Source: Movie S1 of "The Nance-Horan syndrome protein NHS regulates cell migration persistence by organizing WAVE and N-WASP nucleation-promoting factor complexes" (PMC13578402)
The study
The authors inactivate the NHS gene with CRISPR/Cas9 in untransformed human mammary epithelial cell lines, put NHS back in some of them, and test what the protein does in the random migration of single cells in 2D.

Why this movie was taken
It is part of the basic comparison in MCF10A cells. Three panels, left to right: parental MCF10A cells; NHS knockout cells (NHS KO); knockout cells stably expressing Flag-GFP-tagged NHS isoform 1, the long isoform (KO+i1). Cells are sparse, on fibronectin-coated dishes, filmed from 24 h after seeding with a 10x objective. The image is greyscale transmitted light (it looks like phase contrast); no fluorescence is shown. Blue lines are the tracks of individual cells, which were tracked by hand. Images were taken every 10 min; the assay ran 24 h, but the clock in the frames supplied goes from 00:00 to 06:30 (h:min). Scale bar 100 µm.

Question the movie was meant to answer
Does the way single cells move, in speed, direction or area explored, differ between cells with NHS, without it, and with isoform 1 put back?

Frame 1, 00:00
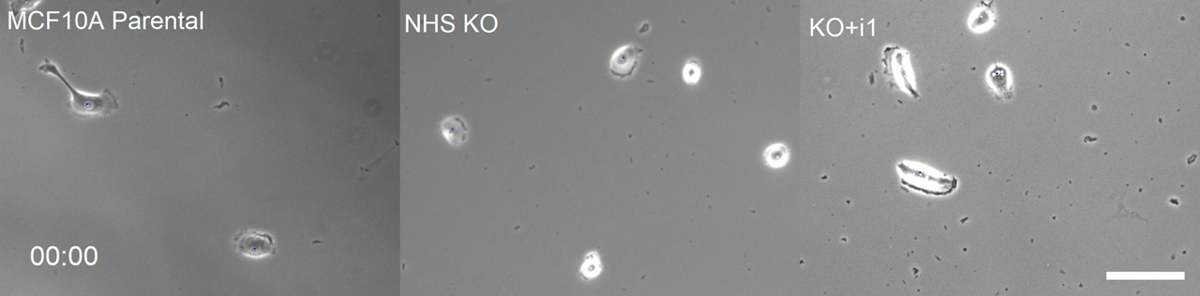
These are isolated mammary epithelial cells on fibronectin, so with few neighbours and no imposed gradient, each cell's path should mostly reflect its own polarity. In such cells, Rac activates the WAVE complex, which turns on Arp2/3; branched actin then pushes out a lamellipodium, integrins grip the fibronectin, and myosin pulls up the rear. How long one lamellipodium stays dominant sets how straight the cell travels. NHS belongs to a family linked to this machinery: it carries a WAVE-homology domain, and its relative NHSL1 binds the WAVE complex. Removing NHS and restoring isoform 1 therefore tests whether it affects protrusion, persistence or speed.

At the start, a parental cell is polarised, with its body joined by a thin process to a flared, still attached tip, either an unretracted tail or a protrusion; another is oval. The five knockout cells are compact and rounded, several ringed by the strong phase halo of thick, poorly spread cells. Two rescued cells are elongated, and the lower one has a dark rim along one long side, probably a ruffling lamellipodial edge, as in crescent-shaped cells that glide broadside; two others are rounder. Shape alone in so few cells cannot reveal speed or direction, and no paths have accumulated yet.

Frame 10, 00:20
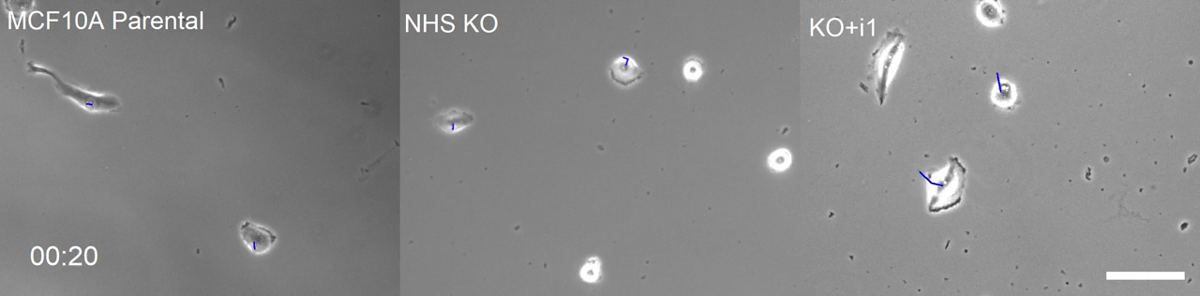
The lower isoform 1-rescued cell is gliding broadside behind its dark rim, which supports reading that rim as an active lamellipodium. It covers roughly 35 µm in 20 min and turns partway as the rim extends around the cell's end and the body swings to follow. Branched actin assembly has probably shifted along the edge, steering the cell without a pause to repolarise. A rounder rescued cell travels about two-thirds as far, led by a faint fringe, so a compact shape does not mean immobility.

The tracked parental and knockout cells shift only about 7–15 µm. The lower parental cell heads toward its ruffled edge. One knockout cell turns sharply toward a dark edge of its own, so protrusion persists without NHS; its three bright, rounded neighbours barely move and are untracked.

The elongated parental cell's thin process lengthens outward by about 14 µm, so its tip is still protruding, but the opposite end is broad, ruffled and also edging forward. The body hardly moves, probably because these opposed ends are competing, and which one will become the rear is unsettled. Two steps from so few cells cannot establish a genotype effect.

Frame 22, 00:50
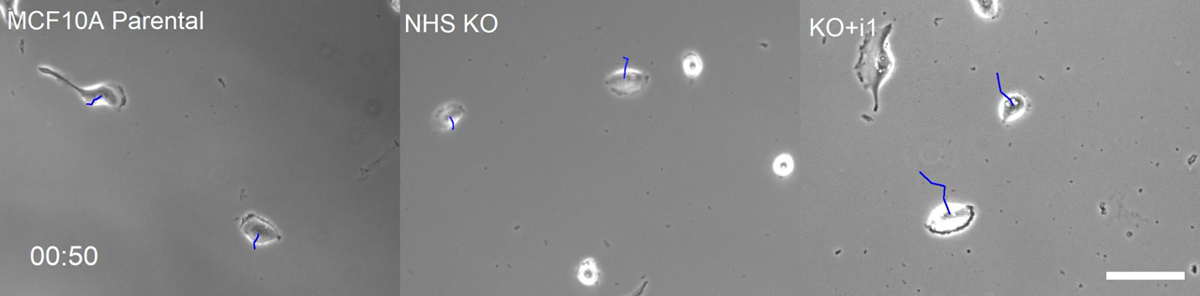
The lower isoform 1-rescued cell turns roughly a right angle by moving its front around its edge. The dark rim fades from one flank while strengthening along the adjacent side, and the body advances only a few micrometres in the first 10 min. It then glides broadside at about 2 µm/min once a new crescent-shaped front is set. Branched actin was probably rebuilt on the new side before traction could carry the body, so a turn this sharp costs a pause that the earlier, gentler one did not. Its rounder companion continues more slowly.

One NHS knockout cell widens into a similar, fainter crescent and moves about 15 µm almost straight, so neither a lamellipodium nor broadside gliding strictly requires NHS. Its bright, rounded neighbours remain nearly stationary.

The elongated parental cell settles the contest between its ends. It broadens at the end opposite its process, its body advances that way, and the process, after lengthening a little further, is drawn after it and now acts as a tail. Myosin contraction probably helps detach it.

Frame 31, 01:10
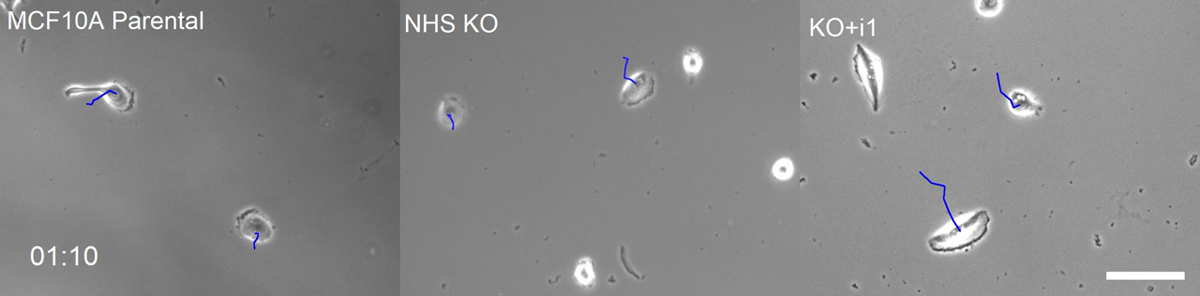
The lower isoform 1-rescued cell is consolidating its new front. Its dark rim spreads sideways in the first 10 min, widening the cell from about 65 to 80 µm, then holds that width. The body glides almost straight but slows to roughly 1.2 µm/min, so a broader lamellipodium preserves heading without raising speed; some branched actin assembly is probably extending the flanks. Its compact companion nearly stalls, then turns toward a small new ruffle. The untracked rescued cell withdraws one end and narrows to a spindle, so restored cells also differ among themselves.

One parental cell retracts its tail tip by about 45 µm while its body advances some 20 µm behind a broad front, supporting the tail reading and suggesting adhesion release with myosin contraction. The other ruffles but stays put, so protrusion is not becoming traction.

One NHS knockout cell turns sharply as its rim shifts sideways, at under 1 µm/min. The other tracked knockout cell barely moves.

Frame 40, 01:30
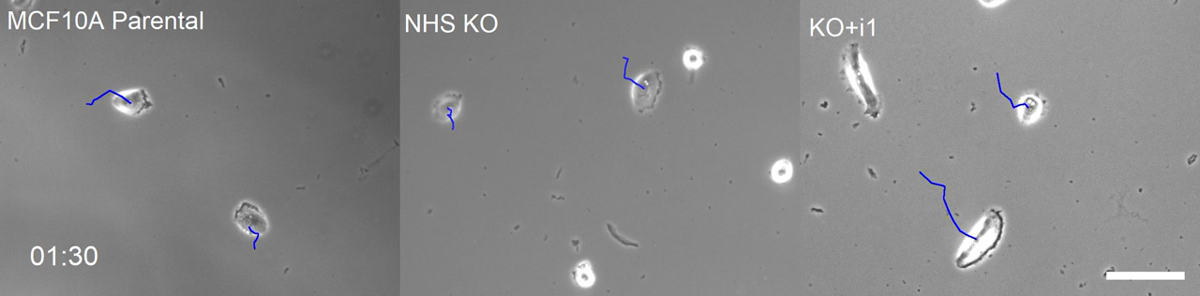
The lower isoform 1-rescued cell is steering while it glides, in contrast to its earlier right-angle turn, when the body stalled. Its long axis rotates by roughly 30° as its path bends the same way, and the body keeps about 1.1–1.4 µm/min. Midway both ends taper and the cell shortens slightly; then one flank extends again and the dark rim forms a broad crescent. Uneven branched actin growth along one continuous lamellipodium, perhaps with uneven rear release, probably produces this smooth turn. Its companion slows and loses its fringe as it rounds, while the untracked spindle broadens at both ends, as though two fronts compete.

The upper parental cell pulls in its remaining tail, about 50 µm, within 10 min. Its body covers only 6–9 µm meanwhile, then speeds up to about 1.5 µm/min in the next 10 min, consistent with losing rear adhesive drag. The other parental cell turns toward its ruffled edge, so protrusion now gains some traction.

The upper tracked NHS knockout cell widens its crescent and advances more steadily, but slowly (0.5–0.8 µm/min).

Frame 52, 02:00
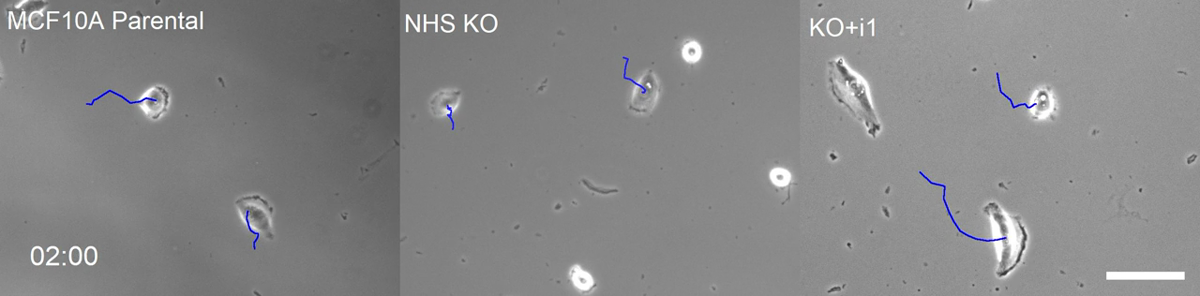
The lower isoform 1-rescued cell carries its turn smoothly onward, bending its path by about another 40° at a steady 1.2 µm/min. It shortens to about 70 µm in the first 10 min, then re-extends past 90 µm without stalling. Its dark rim finally stands clear of one end, which trails, so uneven protrusion and rear release probably both steer it. The untracked rescued spindle stretches to nearly 130 µm, then shortens while one flank spreads. This supports competing ends, perhaps now giving way to a side front.

Both tracked NHS knockout cells still ruffle but barely travel. The upper one's rim moves from its side toward its lower end while the body shifts under about 5 µm, so its steadier advance was short-lived. Unstable protrusion or weak traction could explain this.

Stalling is not confined to knockouts: the lower parental cell slows almost to a stop as it elongates. The upper parental cell, now tailless, continues nearly straight at about 1 µm/min behind a fanning front.

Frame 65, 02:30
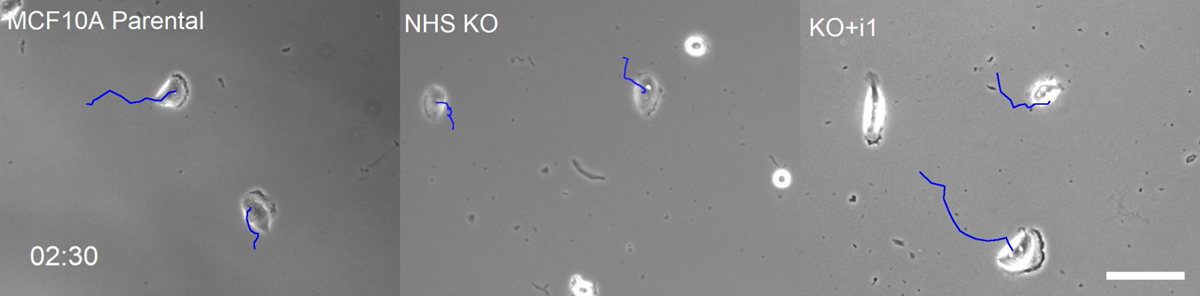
The lower isoform 1-rescued cell loses its long broadside shape and turns again. Its body stalls for 10 min while the lamellipodium advances ahead of it, then the trailing arm is pulled in by about 30 µm or more within the next 10 min. The shorter, compact cell heads off at a sharp angle at just under 1 µm/min, behind a re-formed dark rim. Adhesion release at the arm, with myosin contraction, probably allowed the turn, so isoform 1 does not guarantee lasting direction.

The untracked rescued cell briefly has three points, retracts one and ends as a narrow spindle. The side front I suggested has therefore not held. The compact companion moves nearly straight for 20 min, then slows.

The upper parental cell keeps to about 1 µm/min, bending its path with its fanning front; the lower one ruffles almost in place.

One tracked NHS knockout cell now shifts about 15 µm sideways toward its rim, so its stall was temporary; the other still ruffles without travelling.

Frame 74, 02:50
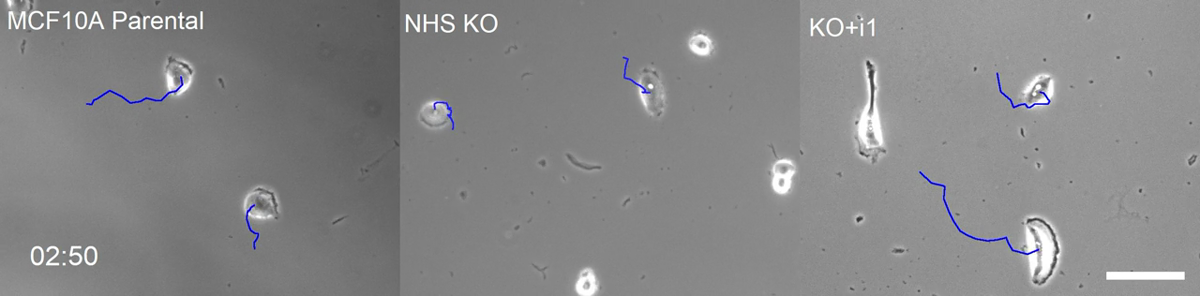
The lower isoform 1-rescued cell rebuilds its broad front within 20 min. Its dark rim closes into one crescent and the cell widens from about 58 to 88 µm, gliding at roughly 2, then 1.7 µm/min. Its heading swings back near its earlier course, so the sharp turn was a brief detour. The untracked spindle flares at one end while the other thins into a tail, suggesting one front has won the competition. The compact companion doubles back, then nearly stops.

One bright, rounded NHS knockout cell becomes two joined lobes within 10 min, most likely cytokinesis. It had been round since filming began, but only in the last half hour did it tighten into a smaller, even disc, about a fifth less in area. That final tightening was probably mitotic rounding; the earlier roundness could be poor spreading or a slow mitosis, which shape alone cannot separate.

The tracked knockout cells barely advance; one turns as its rim moves around its edge. The upper parental cell also turns as its front shifts, at about 1 µm/min, while the lower one spreads a ruffled fan and draws in its pointed rear but hardly moves.

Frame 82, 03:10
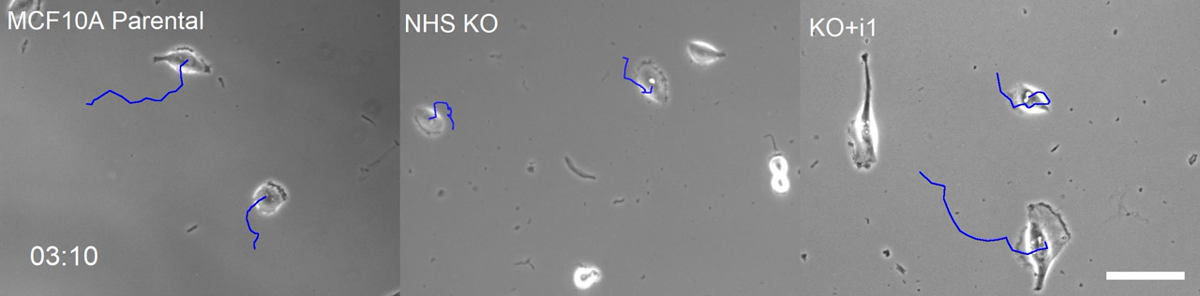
The lower isoform 1-rescued cell is repolarising again. It first lengthens its crescent and glides on at about 1 µm/min. Within the next 10 min its lamellipodium spreads into a thin, broad fan on one flank, the opposite end narrows to a tail, and the body turns roughly a right angle. Branched actin growth has probably become concentrated in that flank, though a small extra protrusion at the old rear suggests polarity is not settled. The untracked rescued cell lengthens to about 140 µm, with its flared front advancing but its tail tip also reaching outward, so its ends still compete.

One rounded NHS knockout cell flattens into a spindle within 10 min without visibly dividing, so that rounding was reversible. The two-lobed cell becomes an even, still joined pair, supporting cytokinesis. The upper tracked knockout cell pauses, then turns roughly a right angle as its rim swings to the adjacent side.

The upper parental cell widens behind a curved front and moves steadily at 1–1.4 µm/min; the lower one finally gains traction, approaching 1 µm/min.

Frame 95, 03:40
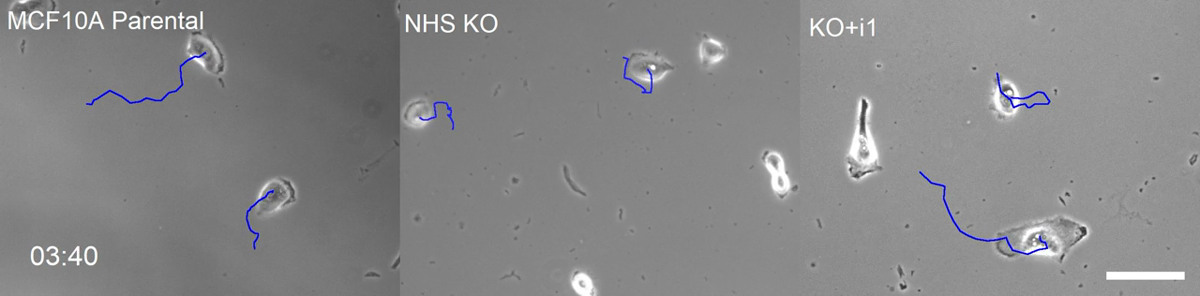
The lower isoform 1-rescued cell loses its single front and stalls, confirming that its polarity was unsettled. The extra protrusion at its old rear spreads into a second lobe while the original fan swings round to the opposite side and the tail shortens, then disappears. The cell ends stretched about 115 µm between two opposed ends, its body displaced under 10 µm, probably because their traction nearly balances.

The untracked rescued cell settles its contest. Its tail draws in steadily by about 55 µm while the ruffled front advances about 15 µm and the body follows, suggesting gradual adhesion release under myosin tension. The compact companion heads back toward its start at about 0.9 µm/min, so steady motion still adds little net displacement.

The upper NHS knockout cell also doubles back, at 0.7 µm/min toward its rim. The two-lobed pair remains joined; the spindle cell rounds again, then starts respreading.

The upper parental cell withdraws its rear point and re-forms a crescent at about 0.9 µm/min. The lower one's gain in traction was brief.

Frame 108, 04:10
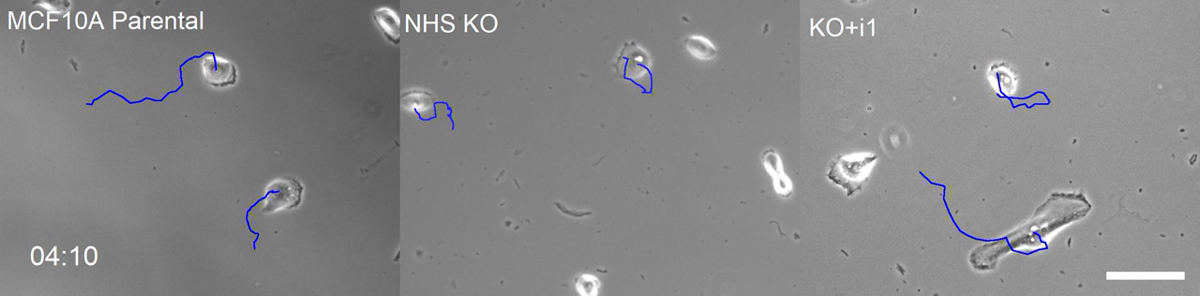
The lower isoform 1-rescued cell is now being stretched by two lamellipodia of similar strength. Both ruffled ends advance outward, lengthening the cell from about 115 to 175 µm at roughly 20 µm per 10 min, while its middle thins and its body barely shifts. Branched actin is probably active at both poles with neither adhesion yielding, so strong protrusion here brings no migration. The untracked rescued cell shows the opposite: it finishes pulling in its tail, re-spreads its front and moves about 30 µm.

The upper parental cell turns roughly a right angle. It elongates, rounds up behind one end while the other thins into a tail, then retracts that tail within 10 min, keeping about 1 µm/min.

The upper NHS knockout cell withdraws its pointed rear and nearly closes a loop; the compact rescued companion also returns close to its start, so looping occurs with or without NHS. The two-lobed knockout pair stays joined, leaving division unconfirmed, but one lobe has partly flattened and both outer ends carry thin dark fringes, so the prospective daughters are probably pulling away from each other.

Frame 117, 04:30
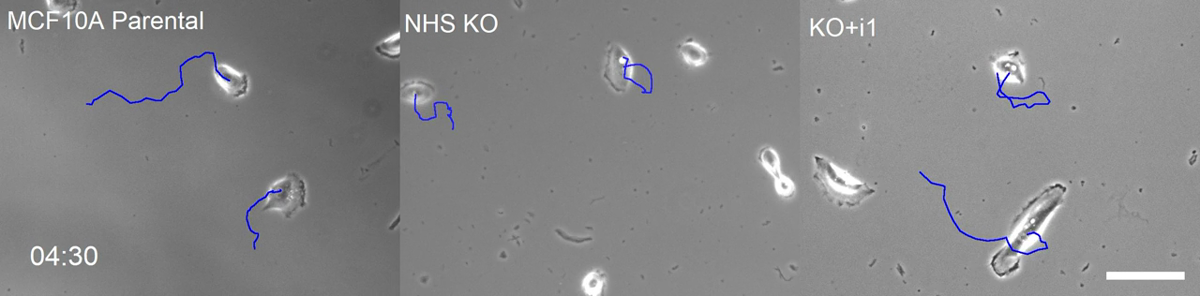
The lower isoform 1-rescued cell stops stretching and begins to shorten, from about 170 to 150 µm, while its long axis swings roughly 20–25° and its body stays under 10 µm from where it was. Both ends remain ruffled but are drawn inward, and its middle thickens again, so myosin tension is probably pulling against weakening adhesions at both poles; neither front has yet won. Its compact companion leaves its loop behind a fringed front at about 1 µm/min.

The untracked rescued cell pulls in its last point within 10 min. Its lamellipodium then spreads from about 65 to 85 µm across in the next 10 min, making a broad ruffled crescent, although its body moves only about 15 µm.

The two-lobed NHS knockout pair's waist thins to a narrow bridge as its lobes move slightly apart, strengthening the case for cytokinesis, though they remain joined. The upper tracked knockout cell widens its crescent and comes back over its starting point, to within about 10 µm, at about 0.8 µm/min.

The upper parental cell narrows behind its front but keeps about 1.1 µm/min; the lower one fans out almost in place.

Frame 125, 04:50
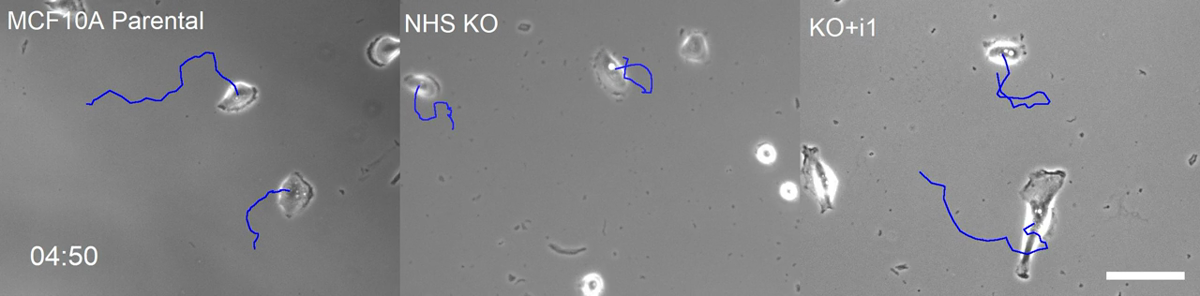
The two-lobed NHS knockout pair has now separated into two similar rounded bodies, which most likely settles it as cytokinesis, so division does not strictly require NHS. Their bridge thins to a dark thread in 10 min, then disappears as they move to about 55 µm apart; a remnant too fine for this objective could persist. About two hours passed between the first two-lobed shape and this separation. The lobe that had partly flattened rounds up again as the bridge is lost, so neither daughter is spread. A neighbouring knockout cell loses its bright halo as it flattens, so spreading also proceeds without NHS.

The lower isoform 1-rescued cell resolves its tug-of-war. One lamellipodium collapses to a taper within 10 min, then to a thin tail, while the opposite end broadens into a ruffled fan. Branched actin has probably become concentrated at the fan, but the tail still grips and the body shifts only 10–15 µm. The untracked rescued cell glides about 25 µm broadside as its axis rotates.

The upper parental cell's front swings round its edge at 1 µm/min; the upper tracked knockout cell continues at about 0.5–0.8 µm/min.

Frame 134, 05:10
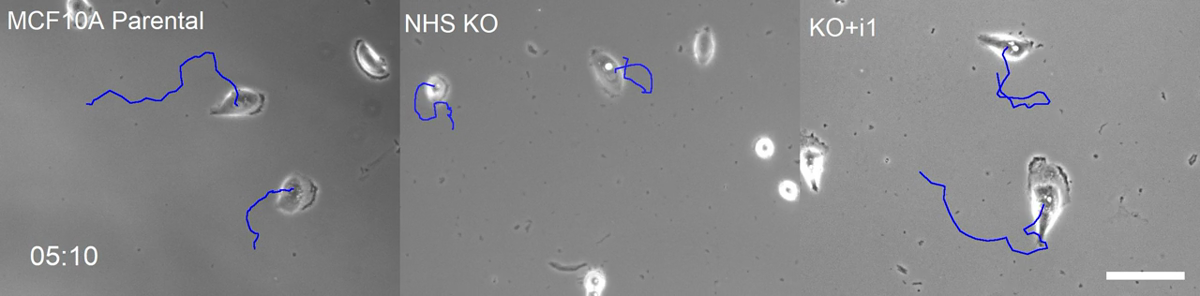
The lower isoform 1-rescued cell converts its resolved polarity into movement. Its tail is drawn in by about 20 µm in each 10 min, while its ruffled fan advances only 5–10 µm and broadens, shortening the cell from about 140 to 110 µm. The body accelerates to roughly 1.2, then 1.6 µm/min, consistent with myosin tension pulling it forward as rear adhesions yield. The untracked rescued cell swaps its broad crescent for a narrower form led by one ruffled end, although the field edge cuts it off. The compact companion extends a pointed process and barely moves.

The lower-travelling NHS knockout cell now speeds up, from about 0.8 to 1.4 µm/min, turning sharply and rounding as it goes, so brief fast steps persist without NHS. The other tracked knockout cell stalls with its crescent intact. The daughters remain rounded and unspread.

The upper parental cell slows to about 0.3 µm/min while its ruffled front shifts to one end and the opposite end tapers, probably while repolarising. The lower one still ruffles in place.

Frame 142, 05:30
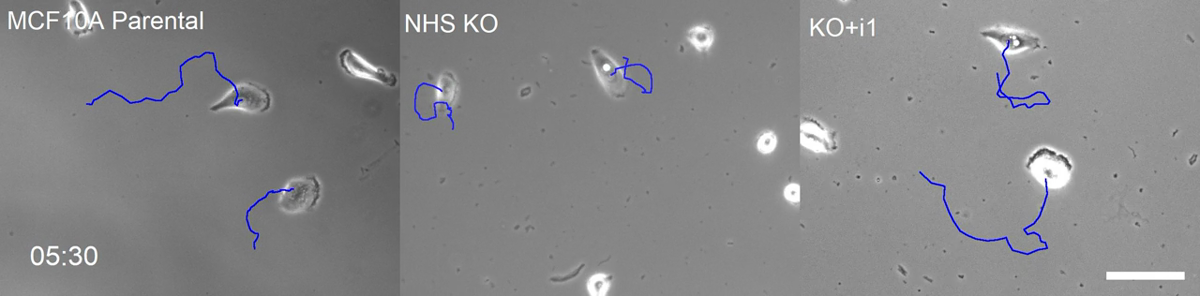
The lower isoform 1-rescued cell completes rear release, and its body moves faster than its front. The tail tip comes in by about 20 µm in the first 10 min, then the whole tail is withdrawn, carrying the rear forward by some 50 µm. The front gains only 5–6 µm per step, so the cell shortens from about 110 to 50 µm while its body moves at 1.4, then 1.9 µm/min. Myosin contraction and elastic recoil probably drive this after adhesions let go. The bright halo suggests the compacted cell is thicker; its persistent ruffled front favours recoil over mitotic rounding. The untracked rescued cell also withdraws its pointed rear and forms a crescent.

The upper parental cell's front spreads away from a still anchored, thinning tail, supporting repolarisation, though its body moves little.

The faster tracked NHS knockout cell flattens again and slows to about 0.5 µm/min. An untracked neighbour rounds up within 10 min, so its spreading was temporary. The daughters drift apart but remain rounded.

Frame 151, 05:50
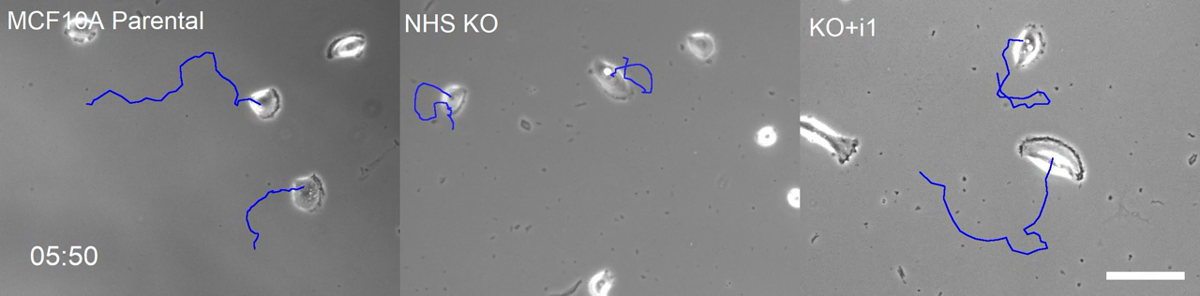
Several cells are now cashing in rear detachment as movement. The upper parental cell withdraws about 35 µm of tail within 10 min while its front hardly advances. Its body then speeds up from 0.3 to about 1.1, then 1.5 µm/min behind a ruffled front, completing its repolarisation. An untracked parental neighbour does the same, ending as a compact crescent. Adhesion release with myosin contraction probably drives both.

The lower isoform 1-rescued cell re-spreads from about 55 to 95 µm and glides at 1.3–1.4 µm/min on nearly the same heading. This supports recoil, not mitotic rounding, and shows polarity surviving the collapse. Its companion pulls in its pointed process, compacts, then moves about 17 µm in one step.

One tracked NHS knockout cell stays put; the other reaches only 0.4–0.8 µm/min behind its faint crescent. The neighbour that had rounded flattens again without visibly dividing, so its rounding was reversible. The daughters drift further apart, still unspread.

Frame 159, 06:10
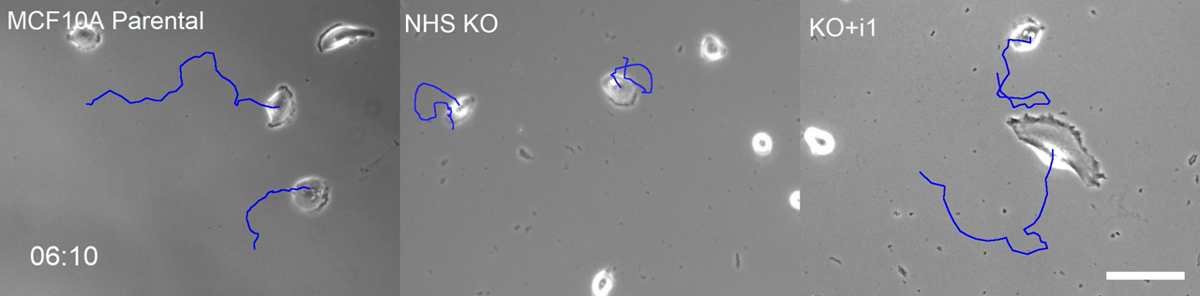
The lower isoform 1-rescued cell is spreading its lamellipodium faster than it moves. Its ruffled crescent widens from about 95 to 145 µm while the body slows to roughly 0.5 µm/min. Branched actin is probably extending both flanks sideways, so their traction partly cancels. The untracked rescued cell loses its flared end and rounds up within the last 10 min; no front remains, so retraction or mitotic entry could explain it.

The upper parental cell widens too, and slows from about 1.5 to 0.8 µm/min as its dark ruffles split toward the two corners. The lower one nearly stops.

Both tracked NHS knockout cells now move at 0.7–1 µm/min, the second after pulling in its upper end, so step speeds overlap between panels. Net displacement differs more: about 30–40 µm for the knockouts, 105–245 µm for parental and 55–170 µm for rescued cells, suggestive but only two cells each. The knockout daughters remain unspread about 80 min after separating.

